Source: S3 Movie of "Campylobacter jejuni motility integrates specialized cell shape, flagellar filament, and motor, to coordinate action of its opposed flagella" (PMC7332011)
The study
C. jejuni has one flagellum at each pole. The authors label the flagellar filaments through an introduced cysteine, film live swimming cells with high-speed fluorescence microscopy, and test how the two opposed flagella are used, in media of different viscosity and in mutants.

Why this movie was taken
To look at the motion of the filament relative to the cell body. The cells are strain WPK440: both chromosomal flagellin genes (flaA, flaB) are deleted and a cysteine-bearing flaA is supplied on a plasmid. They are in Mueller-Hinton broth with 25% Ficoll 400, a viscous Newtonian medium used to slow rotation of the cell body. Filaments carry a DyLight maleimide dye and cell bodies the membrane dye FM 4-64; by the methods, green should be filament (DyLight 488) and red cell body, but the caption does not give the colours. Single panel, no printed clock or scale bar. Field 10.4 × 7.2 µm (long side vertical here); stated duration 2.64 s. The file has 529 frames, about half of them repeats.

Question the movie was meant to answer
Does a filament lying along the cell body move relative to the body, or is it held still?

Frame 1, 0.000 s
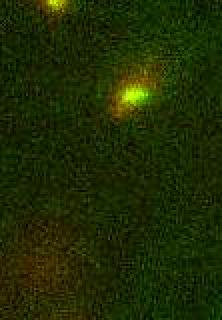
Campylobacter jejuni is a small helical bacterium with a flagellum at each pole. Each flagellum is a rotary motor in the envelope, driven by ion flow, that turns a rigid helical filament of flagellin through a flexible hook. With two opposed flagella, simple pushing from both ends would largely cancel. Other work on polar flagellates shows that a filament can instead fold back and wrap around the body. A wrapped filament could turn against the surface and drive the cell like a screw, or be carried passively as the body counter-rotates to balance motor torque. Here the viscous Ficoll medium slows that body rotation, so filament movement can be separated from body movement. All filaments are built from the cysteine-bearing FlaA, so the dye can report them along their length.

At this moment one cell, about 2 µm long by its FM 4-64 membrane signal, lies obliquely in view. Its brightest DyLight signal is a compact patch over the middle of the body, not a tail trailing from a pole, which suggests filament lying along the body. Neither the poles of origin nor any helical turns are resolved, so wrapping is only probable. A second labelled cell is cut off at the field edge, and a diffuse membrane signal probably comes from an out-of-focus cell. One frame cannot show whether anything is rotating.

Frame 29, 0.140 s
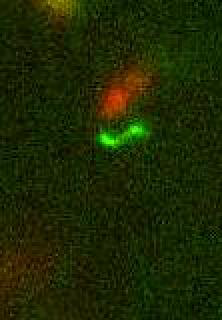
The cell swims with its filament wrapped, then lets it go. Until about 0.10 s the FM 4-64-labelled body advances roughly 0.35 µm toward one pole, near 4 µm/s. Meanwhile the DyLight bands run from that leading pole toward mid-body and start again about every 45 ms. A wave running backward over the surface is what a turning, wrapped helix would produce, and it would thrust the cell forward. The body is too blurred here for its own roll to be read, so a filament fixed to a spinning body is not yet excluded.

Between about 0.115 and 0.135 s the filament leaves the body along one flank, and by 0.140 s it lies beyond the leading pole as a curved segment about 1.7 µm across, clear of the membrane signal. The body has by then slipped back about 0.15 µm. Motor torque or direction has probably changed, though neither is visible; in *Pseudomonas putida* a reversal of bundle rotation starts unwrapping (PMC5711944). The filament's connection to the pole is not visible, and an offset between the two channels could exaggerate the gap. A faint, intermittent DyLight haze off the opposite pole is probably the other flagellum, free and out of focus.

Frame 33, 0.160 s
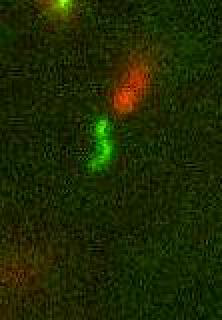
The unwrapped filament swings outward from what was the leading pole and drives the cell back. At 0.140 s it lay crosswise beyond that pole. Its far end then sweeps away from the body, the projected filament shortens at 0.150 s, and by 0.160 s it points roughly away from the cell as a wavy segment about 1.8 µm long. The end nearest the cell stays about half a micrometre from the pole, so the filament is probably pivoting on its flexible hook while the motor turns it. The brief shortening suggests that it tilts out of the focal plane or changes curvature on the way.

The body steepens and its centre shifts about 0.25 µm away from the filament in 20 ms, continuing the slip that began as the filament came off. That fits thrust from the freed filament, though part of it could be body wobble. This large swing relative to the body strengthens the case for unwrapping.

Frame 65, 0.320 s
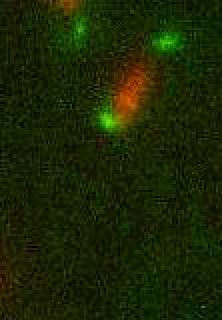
The freed flagellum turns briefly, then almost stops, and the cell stalls with it. Until about 0.19 s its outline changes between successive 5 ms frames, as a fast-turning helix would, and the body slips back another 0.2 µm. From about 0.195 to 0.285 s the filament keeps nearly the same two-spot outline, its brightness passing only slowly from the far spot to the near one, so it turns slowly if at all. The body then stays within about 0.1 µm. The motor has probably paused or slowed, though no frame shows the motor itself. In *Helicobacter suis*, a flagellar bundle likewise slows to a stop just before it wraps (PMC6158295).

Between 0.295 and 0.320 s the filament stretches toward the pole and then folds in, leaving one compact patch against the flank, while the body moves forward about 0.35 µm. Rewrapping has therefore probably begun. A crosswise patch now lies about 1 µm beyond the opposite pole, supporting a second, unwrapped flagellum, although no attachment is visible. The stall could come from two extended flagella opposing each other or from the pause itself. The neighbour's filament also now extends clear of its body.

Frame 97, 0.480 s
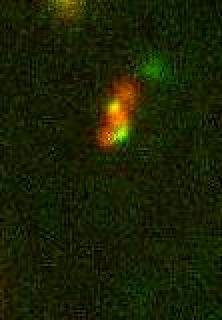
The flagellum has rewrapped, and the cell swims with the wrapped pole in front while the filament turns on the body. The DyLight patch beside the pole moves onto the body by about 0.350 s and stays there. Its bands then run from the leading pole toward mid-body about every 45 ms, near 22 times a second. The body's own helical outline, seen in FM 4-64, also sends a wave rearward, but only about 12 times a second. A filament fixed to the body would keep the body's rhythm, so it is turning independently. The two patches about 1 µm apart on opposite flanks at 0.480 s are about half a turn apart on a helix whose pitch is roughly 1.5 µm.

The body meanwhile advances about 0.75 µm, near 4.7 µm/s. The patch beyond the opposite pole follows it, so it is very probably this cell's trailing flagellum. With one filament folded back and the other extended behind, both can thrust the same way.

The neighbour's free filament disappears by 0.455 s and DyLight now overlaps its body, perhaps another rewrapping.

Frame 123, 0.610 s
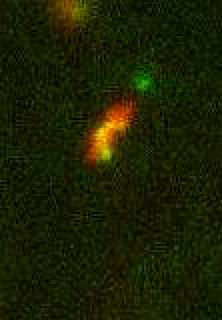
The cell keeps swimming with its wrapped pole in front, and the wrapped filament turns against the body. The body advances about 0.6 µm in 0.13 s, near 4.5 µm/s, and the trailing flagellum's DyLight patch follows, fading and sharpening as a rotating helix passes through focus.

On the leading two-thirds of the body, the bands alternate between mid-body with one flank and the two opposite flanks. The first pattern recurs at 0.480, 0.525, 0.565 and 0.610 s, each time after the bands have run rearward once, so the filament makes about 22 turns a second. The body is steep at 0.480 and 0.565 s and more oblique at 0.525 and 0.610 s: its tilt and helical outline complete only about 12 cycles a second. The filament therefore makes nearly two turns in view for each turn of the body.

A companion movie of this study reports a right-handed body and a left-handed filament. If so here, two waves that both run rearward mean the filament and body turn in opposite senses, and their relative rate is about 34 turns a second.

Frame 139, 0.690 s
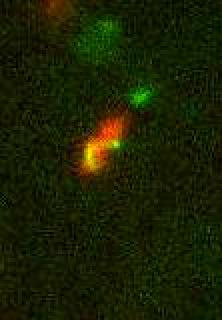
The wrapped filament keeps turning, and its helical wave runs rearward, the direction that would thrust the cell forward. A DyLight patch on one flank slides about 0.6 µm from near the leading pole to mid-body between 0.610 and 0.635 s, then the pattern returns and the slide repeats. Each turn takes about 45 ms, near 22–23 a second, and the wave travels rearward at roughly 30 µm/s. The body advances only about 0.5 µm in these 0.08 s. The wave therefore moves several times faster than the cell, so the filament slips in the medium rather than biting like a screw in a solid. The body completes about one turn in the time the filament makes nearly two.

The trailing flagellum's signal fades at 0.645–0.665 s and then sharpens, probably as it rotates through focus.

The neighbour is unwrapping again: its filament emerges at 0.650 s and by 0.690 s lies clear of the body, probably swinging on its hook, although its attachment is out of view.

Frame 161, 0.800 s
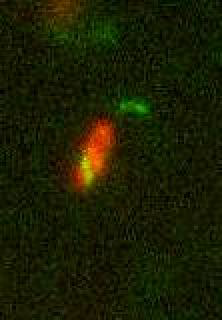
The wrapped filament keeps turning against the body through two more turns, and its wave still runs rearward. The DyLight patch on one flank slides about 0.7 µm from the leading third past mid-body between 0.710 and 0.745 s and begins again near 0.765 s. A turn now takes about 50 ms, slightly longer than before. The body completes about 1.4 turns in the same 0.11 s, near 12–13 a second, so filament and body stay out of step.

The body advances about 0.4 µm, near 4 µm/s, with the wrapped pole still leading. The trailing flagellum follows, changing from a streak reaching almost to the pole at 0.745 s to a crosswise segment at 0.800 s, as expected of an attached helix rotating.

The neighbour's filament remains unwrapped. At 0.780 s it extends from near that cell's body, strengthening the case for attachment.

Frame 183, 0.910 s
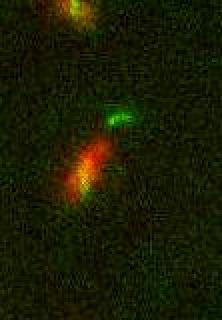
The wrapped filament and the cell body are plainly out of step as the cell swims on. The oblique DyLight band in the leading third at 0.800 s slides to mid-body by 0.820 s and sits on one flank by 0.835 s, while a fresh band brightens near the leading pole. The sequence repeats from 0.855 s and starts again at 0.910 s, at about 18–20 turns a second. The body instead goes from steep to oblique and back to steep over about 90 ms, so matching band patterns fall on different tilts. A filament held still on the body should share its rhythm.

The cell still advances about 5 µm/s, wrapped pole leading. Its trailing flagellum changes between crosswise and lengthwise roughly every 20 ms over 0.80–0.88 s, so it turns faster than the body and probably faster than the wrapped filament appears to.

The neighbour's free filament draws in by 0.820 s, and from 0.855 s DyLight overlaps its body, so it has probably rewrapped.

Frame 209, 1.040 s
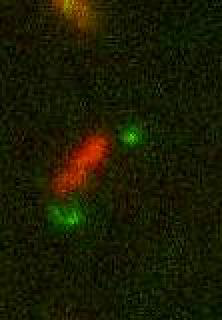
The cell releases its leading flagellum again, ending a wrapped run of about 0.65 s, and loses ground. The wrapped filament slows first: its bands take about 60 ms per turn by 0.92–0.98 s, against 45–50 ms earlier in the run, and the body's roll slows too. At 0.995 s the filament lies along one flank, at 1.020 s signal appears beyond the leading pole, and by 1.040 s a curved segment about 1 µm across lies clear of it. Slowing before release suggests falling or reversing motor torque, which the frames do not show directly.

The body now carries almost no DyLight, supporting the view that the earlier bands were filament rather than surface staining.

The opposite flagellum stays extended and keeps turning until about 1.01 s, changing between crosswise and lengthwise within a few frames. The body slips back about 0.3 µm from 0.995 s as the filament swings out, as at the first release, so the freed filament probably pushes against the direction of travel. A full swimming reversal would require the other flagellum to wrap, which has not happened. The neighbour remains wrapped.

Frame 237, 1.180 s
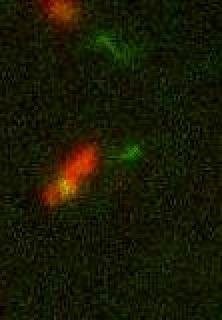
The freed filament swings out, pauses, and is then wrapped again, and the cell resumes swimming toward the same pole. It passes from a hooked curve at 1.065 s to a tail nearly 2 µm long, then keeps almost the same outline from about 1.070 to 1.105 s. The opposite flagellum's signal also changes little in this time and the body does not visibly roll. The body finishes its backward slip by about 1.065 s, having lost 0.15 µm more, and stays put through the pause. A brief motor stop or slowdown probably separates release from rewrapping, as after the first release, though the motors are not seen.

At 1.120 s the filament moves again: it is short and crosswise at the pole by 1.135 s, lies beside the flank, and crosses the leading third of the body by 1.175–1.180 s, so rewrapping takes roughly 50–60 ms. The body advances about 0.5–0.6 µm as the filament folds back, partly through wobble. The opposite flagellum remains extended throughout, so this was an interruption rather than a reversal.

The neighbour releases its filament from 1.085 s, and its body loses most DyLight.

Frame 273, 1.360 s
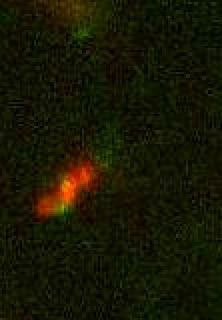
The cell keeps its leading filament wrapped and swims on, but its trailing flagellum has nearly stopped turning. The wrapped filament makes about 23 turns a second, its bands running rearward every 44 ms or so, as in the earlier run. Between 1.270 and 1.300 s the body keeps almost the same oblique tilt, yet the DyLight patches exchange flanks. The body now rolls only about 6 times a second, half its earlier rate, so the filament makes several turns in view for each turn of the body. This separation is the clearest yet that the filament is not held on the surface.

The trailing flagellum stays as one compact spot from about 1.190 to 1.250 s, while the wrapped filament goes round more than once. It later fades and returns slowly, at about the body's own rate, as if carried by the body more than driven. Its motor has probably slowed or stopped. The body advances only about 0.4–0.5 µm in 0.18 s, and by 1.270 s most of that is done, which suits a cell pushed mainly by its wrapped filament.

The neighbour's filament stays extended until 1.300 s, swings in by 1.330 s, and at 1.360 s DyLight reaches its dimming body, probably another rewrapping.

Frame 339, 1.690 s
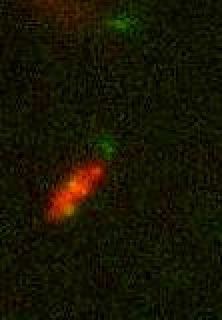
The cell interrupts its run a third time, releasing the leading flagellum, slipping back, pausing, and wrapping it again. DyLight still lies along one flank at 1.410–1.415 s; it lifts off the pole by about 1.430 s, and by 1.470 s a filament at least 1.5 µm long lies clear. From about 1.49 to 1.58 s the filament hardly changes shape, so it is turning very slowly or not at all, and the body scarcely rolls. At 1.595 s it moves again, lies beside the pole at 1.635 s, and by 1.660 s is back on the body, where bands resume their rearward run.

The body slips back about 0.6 µm with little change in tilt, and about 0.5 µm of that falls before 1.49 s, while the filament is swinging out. It then nearly stands still through the pause. The freed filament therefore probably pushes the cell back only while it moves. Rewrapping restores about 0.6 µm. The opposite flagellum stays extended, so the cell has not exchanged its wrapped and trailing poles.

The neighbour had kept DyLight on its body until 1.580 s, then released its filament by about 1.640 s.

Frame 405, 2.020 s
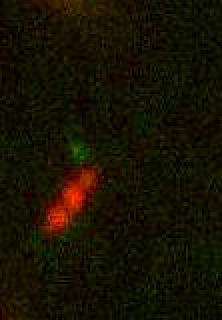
The cell holds its leading flagellum wrapped for most of this interval, then releases it a fourth time. DyLight bands stay on the body until about 2.000 s. A patch then slides off one flank near the leading pole, and by 2.020 s the body has lost nearly all DyLight, leaving only a faint arc around that pole, so this release takes roughly 20–25 ms.

While wrapped, the filament keeps turning against the body at about 22 turns a second, rising to about 26 after 1.830 s, with the wave running rearward. The body meanwhile rolls only about 4–6 times a second and its tilt drifts slowly over 0.2–0.3 s. The filament therefore makes several turns in view for each turn of the body.

Fast wrapped rotation gives little progress here: the body advances about 0.5–0.6 µm by 1.965 s, near 2 µm/s, then slips back about 0.15 µm. The trailing flagellum stays extended but passes only slowly from crosswise to a dim spot, at about the body's pace, so it is probably hardly driven. Its missing thrust is a likely reason for the slow travel.

The neighbour's free filament disappears by 1.745 s and DyLight overlaps its body, so it has probably rewrapped.

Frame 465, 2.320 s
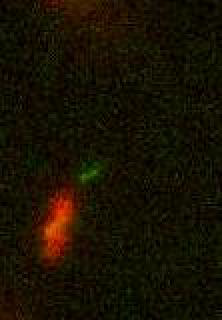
The cell ends its fourth release by wrapping the same flagellum again, and it resumes swimming. From about 2.035 to 2.110 s the body lacks DyLight and the filament sits as a compact patch beside the leading pole, hardly moving, so this flagellum again pauses while free. The body shows its helical outline clearly and does not roll. Opposed motors that cancel each other's torque, or motors that have stopped, could both explain this. By 2.140 s DyLight is on the leading third, at 2.160–2.170 s a patch lies just off one flank, as expected of a filament winding on but not yet tight, and it is on the body by 2.220 s.

The body slips back only about 0.2 µm around release, less than at the earlier releases, and then stays within about 0.05 µm. As the filament winds on it advances about 0.85 µm in 0.2 s, near 4 µm/s.

Once wrapped, the filament turns about 23 times a second with its wave running rearward, while the body rolls about 8 times a second. The trailing flagellum nearly disappears at 2.220 s and then sharpens, changing slowly.

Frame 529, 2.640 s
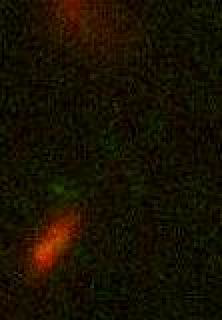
The cell ends the movie still swimming with the same flagellum wrapped and leading, and that filament still turns against the body. Its bands run rearward about 21–22 times a second to the last frames, roughly seven turns in this interval, while the body makes about two. Bodies of similar oblique tilt at 2.425 and 2.585 s therefore carry different DyLight patterns. No filament lies clear of the leading pole, so there is no fifth release.

The body advances about 0.5–0.6 µm in 0.32 s, under 2 µm/s, although the wrapped filament turns about as fast as in the first run, when the cell made more than 4 µm/s. Wrapping therefore does not fix speed. The trailing flagellum stays extended but changes only slowly, nearly vanishing at 2.585 s and returning faintly, through focus changes and some bleaching. It no longer shows the rapid turning of the first run, which could account for the slower swimming.

Overall, the movie argues against a filament held still on the body. The wrapped filament turns with a rearward wave in every wrapped stretch, near 20–26 turns a second in view, and stops only when it is released.

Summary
*C. jejuni* swims with a flagellum at each pole, each turned by a rotary motor through a hook. While running, this cell wraps its leading filament around the body and trails the other, so both can thrust the same way. In every wrapped stretch the DyLight bands run rearward over the body, about 20–26 times a second for most of the movie. The body's own helical outline rolls more slowly: about 12 times a second in the first long run (0.345–0.975 s) and about 4–8 times a second after 1.18 s.

The leading flagellum is released four times, at about 0.12, 1.02, 1.43 and 2.01 s, and is wrapped again after roughly 0.1–0.2 s. Each release has the same order: the filament swings out and the cell slips back 0.2–0.6 µm; the freed filament then hardly moves and the cell stands still; finally it folds back and the cell moves forward. The second flagellum stays extended whenever it can be followed, so the poles never exchange roles. The cell ends wrapped, having travelled about 5.5 µm. Changes in motor torque or direction probably cause the releases, but the motors are not visible.

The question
The wrapped filament moves relative to the body; it is not held still. The movie answers this well. Over all wrapped stretches the filament makes about 38 turns in view, while the body makes about 13 in those where its roll can be read, so a filament fixed to the body is excluded. After 1.18 s the gap is widest: near 22 filament turns a second against about 4–8 body turns. Both waves run rearward. A companion movie of this study reports a right-handed body and a left-handed filament; if that holds here, the two turn in opposite senses, and the filament turns about 34 times a second relative to the body early on and about 28 later. In *Pseudomonas putida*, too, motor rate is filament rate minus body rate, with opposite signs (PMC5711944). This movie alone does not show handedness.

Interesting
1. Only the leading flagellum is released, four times, and each time the freed filament pauses for roughly 0.04–0.09 s before rewrapping. A *Helicobacter suis* bundle also slows to a stop before it wraps (PMC6158295), so a motor pause may be part of the switch. I am fairly sure of the pause, unsure of the cause. Filming *cheY* mutants and many cells would test whether motor switching is needed.

2. The cell slips back mainly while the freed filament is swinging out, at up to about 6 µm/s, and not during the pause that follows. The freed filament probably pushes the cell back only while it moves. The body also stops rolling while both flagella are extended, either because their torques cancel or because both motors have slowed. Cells with one flagellum would separate these.

3. Speed falls from about 4.3 µm/s in the first run to about 2 µm/s after 1.18 s, although the wrapped filament turns at about the same rate. Over the same time the body's roll roughly halves and the trailing flagellum loses its rapid turning, following the body instead. The trailing motor has probably slowed or stopped, leaving the wrapped filament to do most of the work. I am fairly sure of the slowing, less of its cause; light damage is possible. Repeating at lower light and with single-flagellum cells would test it.

